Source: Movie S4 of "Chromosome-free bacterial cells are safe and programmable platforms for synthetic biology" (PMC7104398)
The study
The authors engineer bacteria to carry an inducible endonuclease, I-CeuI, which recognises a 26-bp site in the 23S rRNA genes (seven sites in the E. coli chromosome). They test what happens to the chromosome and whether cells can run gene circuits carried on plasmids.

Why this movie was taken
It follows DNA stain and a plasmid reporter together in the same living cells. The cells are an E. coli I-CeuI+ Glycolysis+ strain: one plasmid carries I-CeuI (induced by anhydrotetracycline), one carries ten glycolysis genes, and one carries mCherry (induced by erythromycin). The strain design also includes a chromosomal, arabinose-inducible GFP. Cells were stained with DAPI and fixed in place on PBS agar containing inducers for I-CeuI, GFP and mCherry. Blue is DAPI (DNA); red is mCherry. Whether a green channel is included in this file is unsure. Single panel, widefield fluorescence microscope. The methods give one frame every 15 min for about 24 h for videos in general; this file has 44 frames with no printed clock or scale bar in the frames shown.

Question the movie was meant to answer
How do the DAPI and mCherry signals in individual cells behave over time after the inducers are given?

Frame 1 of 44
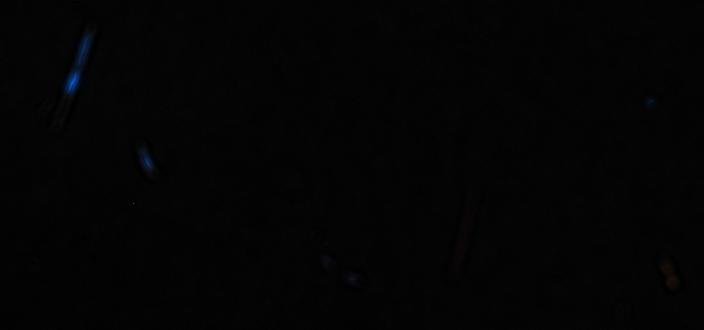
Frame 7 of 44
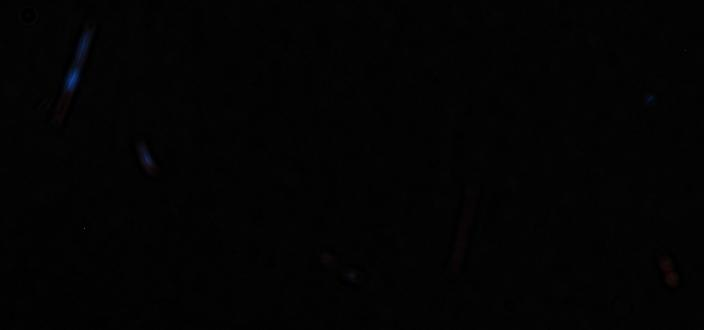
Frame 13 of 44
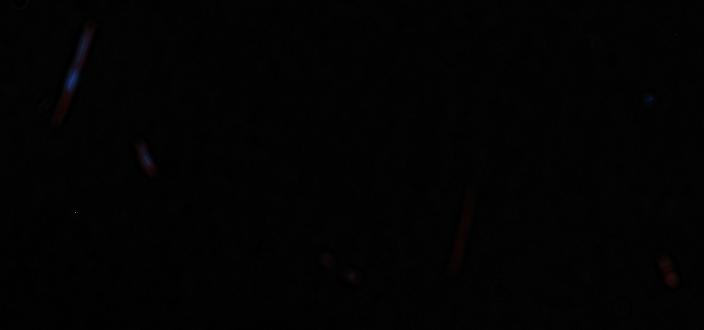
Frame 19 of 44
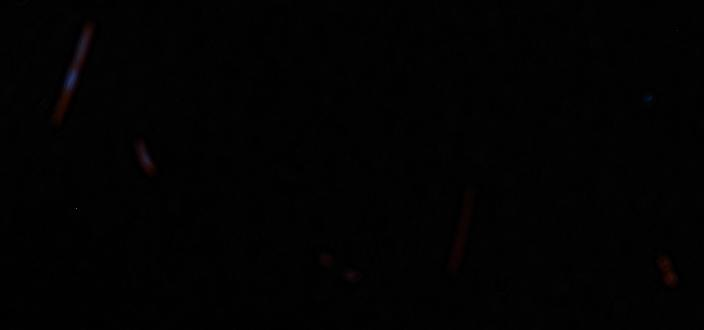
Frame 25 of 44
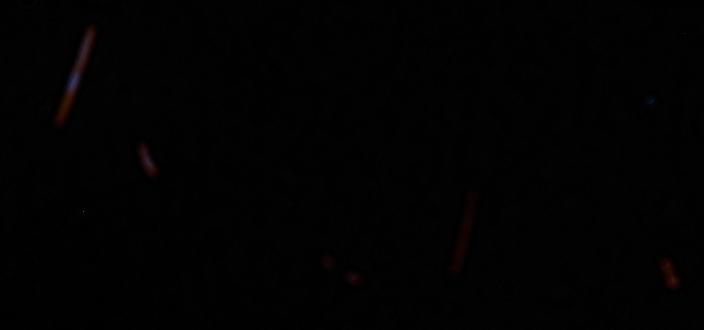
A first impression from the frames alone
Three separate DNA regions lose the same share of DAPI and then stop together at about half. Seen: all three regions fall by a similar fraction, mostly by frames 19-25, then hold while mCherry keeps rising. The small stained object away from the rods does not dim alongside them. Known: RecBCD degrades DNA quickly from an open end, so chance cutting of separate nucleoids should give losses that differ in time and depth. Steady bleaching should not stop. Inference: the decline may contain a shared component, such as dye re-equilibration out of live cells, with a residual pool of uncut DNA, plasmid DNA or RNA-bound dye. Alternatively, cutting may run down in every cell at once, for example if I-CeuI production is overtaken by other plasmid demands or the remaining ends are protected. If so, these cells express the reporter while retaining much of their chromosome.

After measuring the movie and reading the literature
DNA stain fades evenly to half, then stops
In the two bacteria that can be measured, a DNA stain meant to show chromosome loss fades by the same share everywhere, keeps its shape and stops at about half, which may be loss of stain rather than loss of DNA.

The tests that would settle the cause are missing: an I-CeuI-negative strain at the same exposure, an unexposed field, and a DNA marker other than DAPI. What follows is firm on the pattern and a best guess on the cause, for two cells in one movie.

Seen: in 3 of 3 measurable DNA regions of those two cells, DAPI falls together and levels off by about frames 19-22. Corrected for red display colour leaking into blue, the plateaus are 0.50, 0.54 and 0.51 and the time constants 6.6-7.5 frames; decay to zero fits much worse. Against a strict halt, an isolated blue dot drifts upward; scaled to it, the plateaus become 0.42-0.46 with a slight continuing fall.

Also seen: the DAPI pattern does not change. Along the long cell the late profile is 0.56 times the early one (r = 0.997), and in two dimensions 2 of 2 cells keep their pattern (r 0.957-0.985 at the end). The same test does find change elsewhere: in Movie 1A, the same species with I-CeuI, 5 of 6 objects are below 0.95 by frames 20-23 and 6 of 6 at the end. In the I-CeuI-negative control only 2 of 19 are at the end. By shape, the Movie 4 cells look like uncut cells.

Untested: why the stain fades. Even scaling fits loss or bleaching of dye over DNA that mostly stays. The chief evidence against this is that the control does not fall. That control is poorly matched, with rising stain, saturation and whole-field jumps, but it cannot be dismissed. Movie 1A also shows that dye loss cannot be the whole story in the other movies. I put dye loss at about 55% for these two cells, a mixture at about 20%, and synchronised arrest of real degradation at about 8%. The first reader's dye idea is plausible; enzyme run-down has no support.

The paper plots fall-and-plateau curves for other movies in Fig. S3b, ending near 24% in E. coli, not near half. It does not plot Movie 4, and says that newly formed SimCells then began making mCherry. Figs 1-3 hold no DAPI trace. In the pixels, red doubles while DAPI is still at 67-72%, and about half the stain remains at the end. So in the two measurable cells this movie does not by itself show chromosome-free expression; that says nothing about the rest of the culture, where flow cytometry is the paper's evidence. The nearest other paper opened, on I-SceI breaks, shows altered nucleoids and anucleate cells. This is a caution about DAPI traces, not new biology.

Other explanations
(1) Mixture of partial DNA loss and dye loss: about 20%; not separable without matched exposure. (2) Real, even degradation across many chromosome copies that stops at half: about 13%. FOR: I-CeuI- does not show the fall; I-CeuI+ plate counts are lower. AGAINST: kept shape in 2 of 2 cells, same kinetics in both. (3) Slow display or gain change: about 7%; the dot rises about 20-30% late and could hide a continuing small fall, though not cause the early one. (4) Other, including RNA- or plasmid-bound dye as the residual: about 5%; the residual keeps the nucleoid profile. (5) mCherry leak into blue: rejected as the main cause of the plateau, explains the late apparent rise. (6) Defocus, drift, saturation: rejected.

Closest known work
PMC7104398 (opened, source): nearest. Same: DAPI fall to a non-zero plateau after I-CeuI in other movies (Fig. S3b), read as chromosome removal. Left as new: in 2 of 2 measurable cells of Movie 4 about half the DAPI remains, unchanged in shape, while the paper calls them chromosome-free. PMC10051365 (opened): I-SceI breaks in E. coli, fixed and DAPI-stained; unsegregated nucleoids, DNA-free pole zones, RecB-dependent anucleate cells; no live traces. PMC9084601 (opened by keyword): SimCells by I-CeuI, no DAPI time trace in the passages found. PMC11881285 (keyword search gave no match). PMC9638926, PMC5543166, PMC13012131: search abstracts only.

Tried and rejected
MCherry leak as cause of the plateau (corrected, plateau stays). Defocus and drift. Decay to zero. Movie 3 as clean support for dye loss: 33 objects share tau (IQR 12.8-16.1 frames) and 32 of 33 keep shape at frames 20-23, but 17 of 33 are below r = 0.95 at the end, where signal is dim, so it is weak. Movie 2: 1 of 8 below 0.95 at frames 4-6, 8 of 8 at the end, after the one-frame drop. Green at equal red as a sign of chromosomal GFP: the long cell is higher than rod3 and the blobs (about 11 vs 5-6 at red 40), but colour mixing is not separable, no claim. First registration failed, redone. Per-cell fits in Movie 2 and 1B are unreliable because of whole-field steps.

